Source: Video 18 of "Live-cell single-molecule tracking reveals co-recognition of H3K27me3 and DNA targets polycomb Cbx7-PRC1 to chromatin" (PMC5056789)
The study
The authors track single molecules of Cbx proteins (subunits of the Polycomb complex PRC1) in living mouse embryonic stem cells, and use knockout lines to test what role the histone mark H3K27me3 plays in their binding to chromatin.

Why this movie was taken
It belongs to the series filming each Cbx protein in cells lacking Ezh2, the catalytic subunit of PRC2, the enzyme complex that makes H3K27me3. Here HaloTag-Cbx8 is stably expressed in Ezh2-/- cells; the paper's standard is basal expression without doxycycline. HaloTag is labelled sparsely with the dye JF549 (shown in green), so that individual spots can be followed as single molecules. Inclined (HILO) illumination, single panel, 30 ms per frame without dark intervals, 300 frames; the printed clock runs from 0 to 8970 ms. Scale bar 2 µm. This is one of the "fractional studies", used to sort molecules by how fast they move.

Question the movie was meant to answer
How do single Cbx8 molecules move in cells without Ezh2, and what share of them is stationary or mobile?

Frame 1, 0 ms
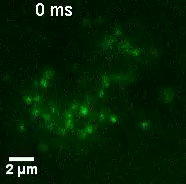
Cbx8 is one of the interchangeable Cbx subunits of PRC1, the complex that compacts chromatin and helps keep developmental genes silent in embryonic stem cells. Its chromodomain can recognise H3K27me3, the mark written by PRC2, while other parts of Cbx8 and its PRC1 partners offer additional contacts with DNA and nucleosomes. A Cbx8 molecule is therefore expected to alternate between diffusing through the nucleoplasm, touching chromatin briefly and staying bound. Without Ezh2 the main H3K27 methyltransferase is gone, although Ezh1 may leave some methylation, so the movie asks how much Cbx8 can still be held on chromatin.

At the start, the labelled Cbx8 molecules are scattered through a region several micrometres across, probably a nucleus, with a second, fainter group that may belong to a neighbouring nucleus; no DNA marker confirms either outline. Several molecules form compact spots, as expected if they barely moved during the exposure. Others appear as dim, broad or elongated patches, which fits molecules moving within 30 ms, but also molecules out of focus or neighbours overlapping. The brightest spots may hold more than one molecule. Only persistence at the same place in later frames can separate bound Cbx8 from mobile Cbx8.

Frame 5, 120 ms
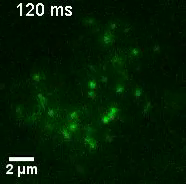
Most labelled Cbx8 is not held in one place for even 120 ms. The brightest molecule at the start has left its site, and several compact spots vanish within one 30 ms frame. Others appear elsewhere, including a close pair in the middle of the field, so bleaching alone cannot explain the turnover; molecules are probably diffusing into and out of the thin focal plane, with some blinking.

A few molecules behave differently. One in the upper, fainter group stays within about 0.2 µm in every frame, as expected for binding to chromatin without Ezh2, though 120 ms cannot tell a brief contact from stable binding. A spot at the lower edge, if it is a single molecule, shifts about 1 µm, which suggests slower diffusion, perhaps with transient contacts. Crowding makes other links uncertain.

Molecules now also occupy the gap between the two groups, so a single nucleus looks more likely than the neighbouring one suggested earlier.

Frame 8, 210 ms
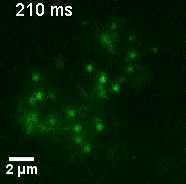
Cbx8 now splits more clearly into a held group and a roaming one. About five molecules keep to their neighbourhood in all four exposures. A dim one at the upper edge and one on the far upper right stay within about 0.1-0.2 µm, the small motion expected of a protein riding on chromatin. Those at the left edge and in the lower middle are nearly as confined. Another wanders 0.3-0.4 µm, more than bound chromatin usually moves in 90 ms, so it may be diffusing slowly between brief contacts.

Binding also appears to begin and end: a molecule that becomes sharp at 150 ms stays put through 210 ms, while the close pair noted earlier leaves its place. The bright elongated pair breaks up, and a spot successively displaced by about 0.6 µm per frame could be one free Cbx8, or different molecules.

Retention without Ezh2 could rest on residual Ezh1 methylation, DNA or PRC1 partners. Fast molecules blur out, so eye counts overstate the stationary share.

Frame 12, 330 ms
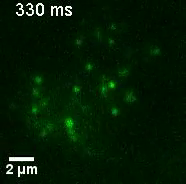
Without Ezh2, some Cbx8 stays on what is probably chromatin for a tenth of a second or more, while other molecules appear to let go. The dim molecule at the upper edge and a brighter one near the middle stay within about 0.2 µm in all five exposures; those at the left edge and far upper right wander slightly more, up to about 0.3 µm.

Other contacts may be ending. A bright central molecule holds its place through 240 ms, then spots appear about 0.5-0.7 µm apart in successive exposures, as if one Cbx8 had been released into diffusion, although different molecules could produce this path. Two confined molecules on the upper right disappear, one by 300 ms and the other by 330 ms, through unbinding, bleaching or blinking. The lower-middle group also blurs and rearranges. Its bright patch at 330 ms probably reflects overlapping molecules, since two separate spots lay there one frame earlier; it is not evidence of Polycomb clustering.

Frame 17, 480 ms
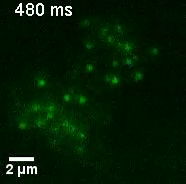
Cbx8 can remain nearly immobile for at least 330 ms without Ezh2. The molecule above the centre is the one that became sharp at 150 ms; it has since stayed within about 0.1 µm in every exposure, the clearest candidate so far for tethering to slowly moving chromatin. The one on the far upper right stays within about 0.3 µm.

Other molecules are held less firmly. The molecule near the upper edge keeps its place from 90 to 420 ms, but by 480 ms the nearest spot lies about 0.4-0.5 µm away, through either release or replacement. One on the lower right stays put through 390 ms and is gone at 420 ms, when a faint smear appears nearby; unbinding followed by fast diffusion fits, but so does bleaching. Two spots left of centre drift 0.4-0.7 µm from 420 to 480 ms, perhaps diffusing slowly between brief contacts.

The bright lower-middle patch dims to an ordinary compact spot by 420 ms, supporting the earlier overlap reading. By 480 ms that area is blurred, probably by mobile Cbx8.

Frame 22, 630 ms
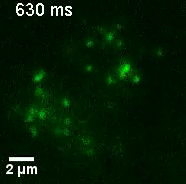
Even without Ezh2, a Cbx8 molecule can be held for almost half a second: the well-tethered one above the centre has stayed within about 0.1 µm in every exposure from 150 to 630 ms, at steady brightness, as expected of one molecule. It therefore probably rides on chromatin, by contacts that do not require Ezh2-made H3K27me3. The far-right molecule drifts about 0.4 µm, a looser confinement.

New contacts may also form. On the right, a molecule becomes sharp at 570 ms and stays within about 0.2 µm through 630 ms, although recovery from blinking near an earlier position is possible.

Elsewhere Cbx8 keeps exploring. The two molecules left of centre come within about 0.6 µm of each other, then only one spot remains; a chance approach explains this without interaction. Streaks below the centre at 570-600 ms, gone by 630 ms, suit fast diffusion. The bright patch on the right builds up only from 600 ms, so it is probably molecules overlapping, not a stable Polycomb cluster.

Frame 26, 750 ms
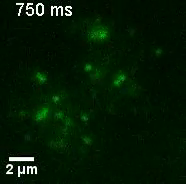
Cbx8 can now be seen held for at least 600 ms without Ezh2: the molecule above the centre has kept within about 0.2 µm in every exposure since 150 ms. At 720 ms a second Cbx8 appears about 0.5 µm beside it, and by 750 ms only a dim smear lies nearby. This was probably a mobile molecule passing by, with no sign of joint binding. The far-right molecule, which wandered earlier, now stays within about 0.15 µm; it may have gained a firmer contact, though it is dim and hard to localise.

Lower on the right, another Cbx8 sharpens and brightens by 690 ms while shifting about 0.5 µm in all, which suits slow movement into focus with brief contacts better than one fixed site.

The bright patch on the right separates by 660 ms, supporting overlap. A lower-left arc of signal at 690 ms is gone one exposure later, so moving or overlapping molecules probably formed it. The broad upper patch drifts about 0.8 µm, probably from mobile or out-of-focus molecules.

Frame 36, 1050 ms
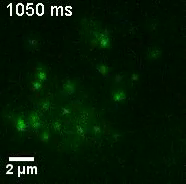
The firmest Cbx8 contact seen so far now ends. The molecule above the centre stays within about 0.2 µm through 870 ms, about 0.75 s after it became sharp at 150 ms, then is only a faint trace at 900 ms and gone by 930 ms. Loss in place within two exposures suits dye bleaching in particular, but unbinding or drift out of focus would look alike, so its binding time is only a minimum. A spot about 1 µm away from 990 ms could be the same molecule but is more likely another. The far-right Cbx8, held more loosely since about 150 ms, keeps its site through 960 ms, then broadens and shifts about 0.3 µm, perhaps loosening or leaving focus.

Free Cbx8 also appears: one compact spot on the right seems to move about 0.5 µm in 30 ms, then 1 µm in 60 ms, too far for chromatin motion. The lower-left crowd disperses by 960 ms and refills by 1050 ms, as expected of a mobile pool. The left-edge site stays occupied by one or two molecules, possibly through exchange.

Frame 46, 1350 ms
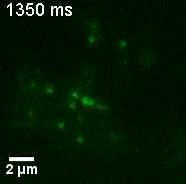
Contacts with chromatin now look brief and loose, and no Cbx8 stays sharply held through the whole 300 ms. The far-right molecule stays within about 0.3 µm through 1140 ms and is lost by 1200 ms, after about a second at its site, the longest occupancy so far though a loose one; the broad haze nearby at 1350 ms could be the same molecule out of focus or another one.

In the lower middle, a Cbx8 keeps its place from 1200 to 1260 ms, then creeps about 0.4 µm by 1350 ms. A loosely tethered chromatin segment or slow diffusion with repeated contacts could produce this. Above it, another stays within about 0.15 µm from 1260 ms while fading, which favours bleaching or loss of focus over release. A molecule left of centre jumps 0.7-0.8 µm between some exposures, more like diffusion.

The upper patch resolves into several molecules by 1140 ms, supporting overlap. Central bright patches form at different places, so the row at 1350 ms is probably passing Cbx8, not a Polycomb cluster.

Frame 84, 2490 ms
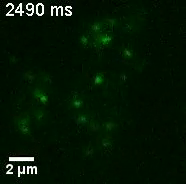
Most visible Cbx8 keeps changing place, while a few molecules are held, some loosely. Near the upper edge, a dim signal is present in every exposure from 1350 to 1920 ms, keeping within about 0.4 µm, so some Cbx8 was held there for over half a second without Ezh2, perhaps on mobile chromatin; it is gone by 1950 ms. A brighter central molecule keeps within 0.3-0.4 µm from 2040 to 2250 ms, then reappears nearby until 2370 ms. This suits loose tethering or repeated brief contacts. In the upper group, another Cbx8 settles from 2310 ms and stays within about 0.3 µm through 2490 ms.

Just below the centre, a sharp Cbx8 lies at almost the same point at 2310 and 2490 ms but is not held there: in between it shifts up to about 0.7 µm from one 30 ms exposure to the next. It is probably diffusing slowly with short pauses, and its return is probably chance.

The bright central pair is gone by 1530 ms, supporting passing molecules rather than a Polycomb cluster. The lower-left crowd keeps refilling. Visible Cbx8 holds at about 15 spots per exposure here, against about 27 in the first 600 ms, so bleaching outpaced arrival early and the two are now nearly balanced.

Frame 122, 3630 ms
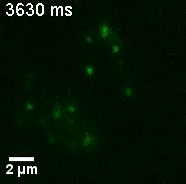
Near the upper edge, Cbx8 now occupies one site for about a second without Ezh2, the most lasting hold since the start. Signal is present there in every exposure from 2610 to 3630 ms, mostly within 0.2-0.3 µm, and returns within about 0.1 µm of one point at 3060, 3240 and 3450 ms. Its usual brightness is steady, which favours one held molecule. Brief surges, strongest near 2670 ms and again near 3200 ms, fit mobile Cbx8 passing over it. At 3630 ms the brighter signal about 0.4 µm away is probably another such neighbour, though the held molecule could be loosening.

Shorter contacts also form and end. On the right, a Cbx8 keeps within about 0.3 µm in every exposure from 2850 to 3120 ms and is gone by 3150 ms, through unbinding, bleaching or loss of focus; it creeps slightly, as expected on moving chromatin. In the lower middle, another settles at about 3390 ms and stays within about 0.2 µm, with one brief disturbance, through 3630 ms.

The roaming molecule just below the centre has left by 2520 ms. Most other positions change at each exposure, as expected of a mobile pool. Somewhat fewer molecules are visible at the end, possibly from bleaching, though numbers fluctuate.

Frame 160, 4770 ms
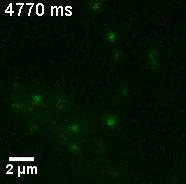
At the lower edge, one dim Cbx8 now shows one of the firmest contacts of the movie without Ezh2. Its site is occupied from 3780 ms, with a brighter molecule overlapping near 3990 ms, and from 4050 to 4770 ms it stays within about 0.1 µm in every exposure at similar brightness. One binding event on slowly moving chromatin is therefore more likely than repeated exchange. Neighbours about 0.5 µm away come and go, which gives the area its changing shape.

The upper site keeps its Cbx8 through about 3960 ms, roughly 1.3 s in all, and loses it by 3990 ms in a single step, as bleaching or release would. The surge that accompanied its apparent loosening has passed by 3660 ms, so it was probably a passing neighbour. Above the centre, a spot stays near one place from 4470 to 4590 ms but wanders 0.3-0.4 µm, a looser contact, and is gone by 4620 ms.

On the left, a bright patch keeps within about 0.3 µm from 3720 to 3990 ms, shows two spots at 3810 ms and has resolved by 4200 ms; a briefly held Cbx8 overlapped by others explains it better than a Polycomb cluster. A faint streak about 1.6 µm long on the far right at 4770 ms fits one freely diffusing Cbx8, or two blurred neighbours.

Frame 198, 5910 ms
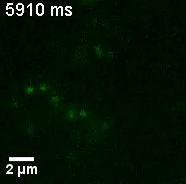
Without Ezh2, Cbx8 is now held at several sites at once, and a new firm contact begins. On the left, a bright molecule becomes sharp at 5520 ms and stays within about 0.2 µm in every exposure to 5910 ms, so it probably lands on chromatin here, though arrival from outside the focal plane is possible. At the left edge, a dim Cbx8 keeps within about 0.1-0.2 µm in almost every exposure throughout. Exchange is therefore less likely than one lasting contact, and its signal halves between 5880 and 5910 ms, as if one of two dyes bleached.

The lower-edge molecule holds its place until about 5400 ms, some 1.6 s after the site was first occupied, and dims gradually before it is lost, which suits drift out of focus or bleaching better than sudden release.

Right of the lower middle, a Cbx8 creeps about 0.6 µm in small steps from 4770 to 5160 ms, as expected of a loose contact. The signal doubles by 5190 ms, so a second molecule has probably joined or replaced it. The far-right streak is gone by 4950 ms, as expected of a free molecule. In the final diagonal row only the left spot is held; the others are shifted or new, so the alignment is probably chance.

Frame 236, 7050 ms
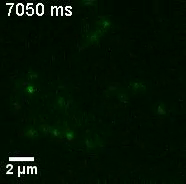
Without Ezh2, one Cbx8 molecule now shows the firmest retention of the movie. The bright, sharp molecule that appeared on the left at 5520 ms stays within about 0.1 µm in every exposure of this interval, for 1.5 s so far, with steady brightness and no break, so this is almost certainly one binding event and not repeated exchange. If it is on chromatin, DNA contacts, PRC1 partners or residual Ezh1 methylation may hold it; in other Ezh2-null mouse embryonic stem cells Ezh1 still places H3K27me3 at the core of Polycomb targets and keeps PRC1 there (PMC6459869). Dye stuck outside chromatin cannot be excluded.

The left-edge Cbx8 remains at its site at about half its former brightness through 6660 ms, then only a faint trace stays, probably from bleaching or loss of focus. In the lower left, another Cbx8 keeps within about 0.2-0.3 µm in every exposure from 6570 to 7050 ms, as expected of a contact of about half a second.

Most other Cbx8 keeps exploring. The diagonal row breaks up by 6480 ms, supporting chance alignment, and a bright molecule on the right at 6480 ms is gone by 6660 ms. Upper-right spots lie 0.8-1 µm apart in successive exposures, fitting diffusion or replacement.

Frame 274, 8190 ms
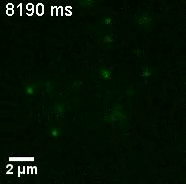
Without Ezh2, Cbx8 retention now extends into the seconds range. The sharp molecule on the left stays within about 0.1 µm through 8190 ms, now about 2.7 s since it appeared, so H3K27me3 made by Ezh2 is not needed for it to be held. It is seen in every exposure but one, at 8160 ms, when the held molecule near the upper edge also dims; a dip shared by distant sites is not unbinding. Dye stuck outside chromatin remains possible.

Near the upper edge, a dimmer Cbx8 settles at about 7110 ms and keeps within about 0.1 µm from then on, about 1.1 s so far, making the left one less exceptional. The faint left-edge site can still be made out to 8070 ms, then is empty, through release, bleaching or loss of focus.

In the lower left, spots shift 0.3-0.7 µm between exposures, suiting loose contacts or replacement. Two bright Cbx8 molecules about 0.7 µm apart near the centre lie close together for only about 0.1 s around 7440 ms and are gone by 7590 ms, so they were probably passing neighbours, not a Polycomb cluster. Most other positions keep changing, so the mobile pool persists around these few held molecules.

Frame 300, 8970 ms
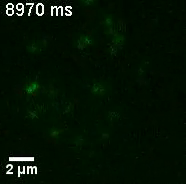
At least two Cbx8 molecules stay held to the end of the movie without Ezh2. On the left, Cbx8 keeps within about 0.1 µm of its site to 8970 ms, about 3.5 s in all. Its signal falls to a quarter or less of its usual level three times, from 8220 to 8280, 8340 to 8370 and at 8460 ms, for one to three exposures each, and returns each time to similar brightness at the same place. The held molecule near the upper edge does not dim with it, so a general loss of focus is unlikely. Dye blinking on one bound molecule explains this best; rebinding at so exact a point within 30-90 ms is much less likely. The second spot about 0.5 µm away at 8970 ms is probably a passing neighbour.

Near the upper edge, the dimmer Cbx8 keeps within about 0.1 µm, now for almost 1.9 s. In the lower left, spots at 8310 and 8460 ms differ by about 1.4 µm, so molecules probably exchange there, but from 8550 ms one stays within about 0.5 µm, a looser contact.

Most other Cbx8 stays mobile; the bright central molecule is gone by 8580 ms. Measuring the stationary share needs full tracking, and showing what Ezh2 loss changes needs wild-type cells.

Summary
Cbx8 is a subunit of PRC1 that searches the nucleus by diffusion and pauses where its chromodomain, DNA contacts or PRC1 partners engage chromatin. Without Ezh2, most labelled Cbx8 appears mobile: the brightest spot at 0 ms has left its site by 120 ms, and positions keep changing to 8970 ms. A minority stays confined. One molecule above the centre kept within about 0.2 µm in every exposure from 150 to 870 ms, about 0.75 s. Others held for about 1.3 s near the upper edge (2610-3960 ms), 1.6 s at the lower edge (3780-5400 ms), over 2 s at the left edge (from about 4440 ms), almost 1.9 s at a second upper-edge site (from 7110 ms) and 3.5 s on the left (5520-8970 ms), the last interrupted only by brief dips that suit dye blinking. Many other contacts lasted tenths of a second. Bright patches, such as the central one at 1350 ms, dispersed, so overlap explains them better than lasting clusters. Visible molecules fall from about 27 per exposure in the first 600 ms to about 9 at the end, mostly before 1.5 s, probably from bleaching only partly offset by new arrivals.

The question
The movie answers this partly. Single Cbx8 molecules without Ezh2 include both confined and mobile ones, with the mobile majority best shown by turnover from 0 to 480 ms. Confinement is clearest above the centre from 150 to 870 ms and on the left from 5520 ms. Ezh2-made H3K27me3 is therefore probably not strictly required for some retention. That does not rule out H3K27me3 itself, because Ezh1 can still deposit it at the core of Polycomb targets in Ezh2-null mouse embryonic stem cells (PMC6459869), and no chromatin marker proves what holds these molecules.

The exact stationary share cannot be read, because fast molecules blur and crowding confuses links. Linking compact spots through all 300 frames, roughly 10-25% of spot sightings belong to a molecule confined to 0.1-0.2 µm for at least five exposures, against about 50-70% in the paper's wild-type Cbx8 movie, 70-95% for histone H2A and 25-50% when Ezh2 is restored. This fits weaker Cbx8 binding without Ezh2, but it compares one movie each with different spot densities. It agrees in direction with other work: removing PRC2 modestly lowers the bound fraction of Cbx-containing PRC1 without changing the share of stable binding events (PMC7873255).

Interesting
1. Firm holds of a second or more persist without Ezh2 while most Cbx8 roams. Losing the mark may make binding rarer without shortening it once it forms (low confidence; few events). Bleaching-corrected, long-exposure time-lapse tracking in wild-type, Ezh2-null and Ezh1/Ezh2-null cells would test this.

2. Some Cbx8 wanders 0.3-0.4 µm while staying near one place, as one central molecule did from 2040 to 2250 ms. This could be slow diffusion with brief contacts, or loosely tethered chromatin (moderate confidence in the motion, low in its cause). Tracking alongside labelled histone H2B, and with chromodomain or DNA-binding mutants, would test it.

3. Held times range from about 0.1 s to at least 3.5 s, perhaps reflecting more than one binding mode (moderate confidence in the range, low in the modes; bleaching truncates the long holds). Repeating the movie after removing Ezh1 or Ring1b could show whether residual methylation or PRC1 assembly supports the longer class, with a locus or PRC1 marker to confirm that the held molecules sit on Polycomb chromatin.

